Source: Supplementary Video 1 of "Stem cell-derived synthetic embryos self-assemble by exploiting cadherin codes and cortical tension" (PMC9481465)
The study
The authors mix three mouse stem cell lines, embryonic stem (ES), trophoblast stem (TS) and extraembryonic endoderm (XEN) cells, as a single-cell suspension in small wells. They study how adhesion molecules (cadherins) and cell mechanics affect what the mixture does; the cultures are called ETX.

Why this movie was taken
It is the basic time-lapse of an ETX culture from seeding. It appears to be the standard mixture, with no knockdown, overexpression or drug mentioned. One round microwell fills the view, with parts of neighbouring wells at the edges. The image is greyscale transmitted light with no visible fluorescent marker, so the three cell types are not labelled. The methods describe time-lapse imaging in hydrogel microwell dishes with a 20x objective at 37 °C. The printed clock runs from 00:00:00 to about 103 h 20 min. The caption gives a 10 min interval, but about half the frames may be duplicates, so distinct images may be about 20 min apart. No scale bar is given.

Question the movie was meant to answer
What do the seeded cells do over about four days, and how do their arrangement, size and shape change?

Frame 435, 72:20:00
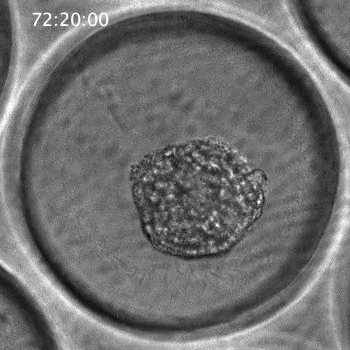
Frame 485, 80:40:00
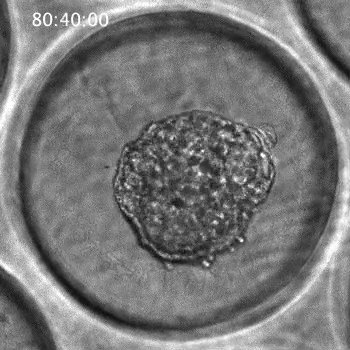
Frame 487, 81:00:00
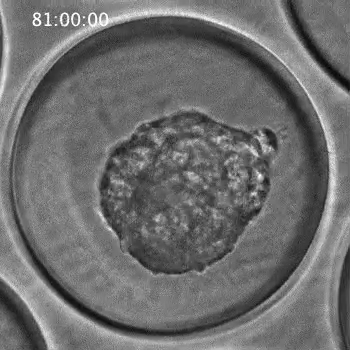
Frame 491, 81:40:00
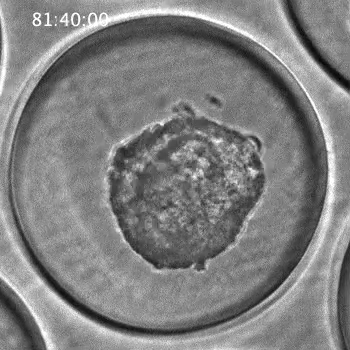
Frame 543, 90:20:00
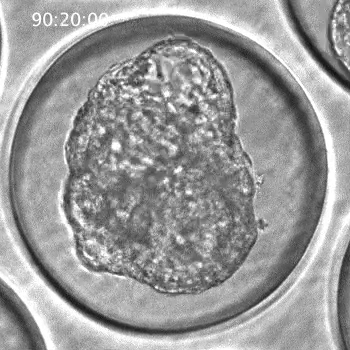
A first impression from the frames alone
A small clear protrusion marks, many hours ahead, the end where the vesicular cap and elongation appear. Seen: a clear round body projects from one flank at 70:40, and a protrusion sits on the upper right flank from 72:20 to about 85:20, rounding up and flattening. Clear spaces then open beside it from 86:00. By 88:40 to 90:20 that end carries the vesicular cap and forms one pole of the elongated body. The 70:40 body lies lower on the flank, so it may not be the same structure. Inference: a local group of distinct cells, or a weak spot in the outer layer, may have set the axis well before elongation was visible. Coincidence is possible with one structure.

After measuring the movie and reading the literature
Early surface bump sits where cap later forms
In the one filmed stem-cell embryo model, a cell-sized bump first seen at about 70 hours stays on the side that about 15 to 20 hours later carries a clear cap, but the match is no closer than chance could give in a single structure, and cause was not tested.

The decisive tests could not be run. They need many wells scored blind, lineage labels and a perturbation; the paper has one movie, with one whole structure in view. The chance test that could be run does not favour the claim: the same contour tracker begun at 36 angles ends as near the cap pole as the bump does in 14% of starts, and only 1 of 3 tracked bumps ended within 23 degrees.

What is seen is sound. ETX structures grow from mixed ES, TS and XEN cells. Here a cell-sized clear body appears on the right flank by 70:00, and a protrusion persists there, flattening briefly, until about 86:20. The first reader doubted that the lower body at 70:40 was the same one. The whole structure was turning: debris moved from 115 to 157 degrees while the bump moved from -15 to 21. One structure is likely, with a gap at two flat frames.

From 85:40 to 93:00 two debris marks turned 68 and 57 degrees and the bump site 56, ending as the cap's right shoulder. Between 72:20 and 85:40 no independent landmark was followed. At 90:20 the site lay 6 degrees from the centre of the bright cap region and 23 from the long-axis pole; at the end it was 34 from the pole. It marks a shoulder, not the tip.

Several measurements go against a special role. The contour score of the bump is matched by a second ridge. A left bump grew large and ended at the waist or lower flank. The top blister ended 54 degrees from the cap pole. Interior texture leaned to the bump's side as early as 72:40, then wavered, and was steady only from about 79 h; bright tissue lay beside the bump by 81-85 h. The lead over outline is about 15 h; the lead over internal difference may be nil.

The paper offers the simpler account. Sorting plateaus by 24 h, ES and TS parts are stacked from day 1-2, and TS tissue forms several lumens by day 3. Filmed iETX embryos likewise show a TS clump at 24 h, a TS compartment at 48-72 h and elongation after 72 h. I infer, without markers, that the bump is surface cells at the edge of a compartment already present. Cause is untested.

Verdict: bump and position confirmed in one structure; predictive value not shown; axis-setting cannot be judged from this movie. I found no report of the bump in the source paper or in limited searches.

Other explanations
1. Coincidence, about 0.4. For: n=1; 14% of tracker starts end as near the cap pole, 33% as near either pole; simple geometry gives 13% for one bump and 34% for three. Other bumps exist: lobes at 59-60 h, a top blister at 461-473, and a left bump that grows large yet ends at the waist or lower flank. Against: the bump and a bright domain that becomes the cap are direct neighbours by 81-85 h.
2. The bump is a weak spot or organiser that sets the axis, about 0.05. For: it is seen in outline first and is absorbed where the cap forms. Against: interior texture leans that way about as early; another large bump made no pole; nothing was perturbed.
3. Dying cell or debris stuck to the surface, about 0.03. For: real debris clings to the same body. Against: the bump is clear, continuous with the outline and reabsorbed, unlike the dark stalked debris.
4. Focus, light or compression artefact, under 0.02. It is seen before and after the jump at frame 487; background gradient points elsewhere. Blocky frames (423, 431, 507) blur it only briefly.

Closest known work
Nearest: PMC7883308 (opened), iETX embryos filmed in the same kind of PEG-hydrogel wells. At 24 h the TS cells form 'a very small layer or clump'; the TS compartment emerges at 48-72 h; elongation follows from 72 h. Same: a small distinct group is present long before the compartment and elongation. Differs: labelled cells, a much earlier clump that is the compartment itself. Left as new: only a label-free, cell-sized surface bump on the future cap side, in one structure.
PMC9481465 (source, opened): sorting sets compartments by 24 h; no bump.
PMC11607688 (opened): gastruloids polarise T before elongation; a gene-expression pole in another system.
PMC9534772 (opened by passages): selection by ES/TS/VE morphology; nothing on early bumps.
PMC6353907 (opened): ETX-embryoids; no matching passage.
PMC8677818 (not opened): elongated compartmentalised embryoids; abstract only.

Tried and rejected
Treating the lower 70:40 body as a separate structure: debris turns about 42 deg and the bump about 36, so rotation explains it. Illumination as the source of one-sided brightness: background gradient points elsewhere. Using contour persistence as proof of identity: dropped, because a second ridge near 64 deg scores as high. Carrying the bump back before 70 h: right-flank lobes at 59-60 h could not be linked. Neighbouring wells: contents visible only late and at the frame edge.

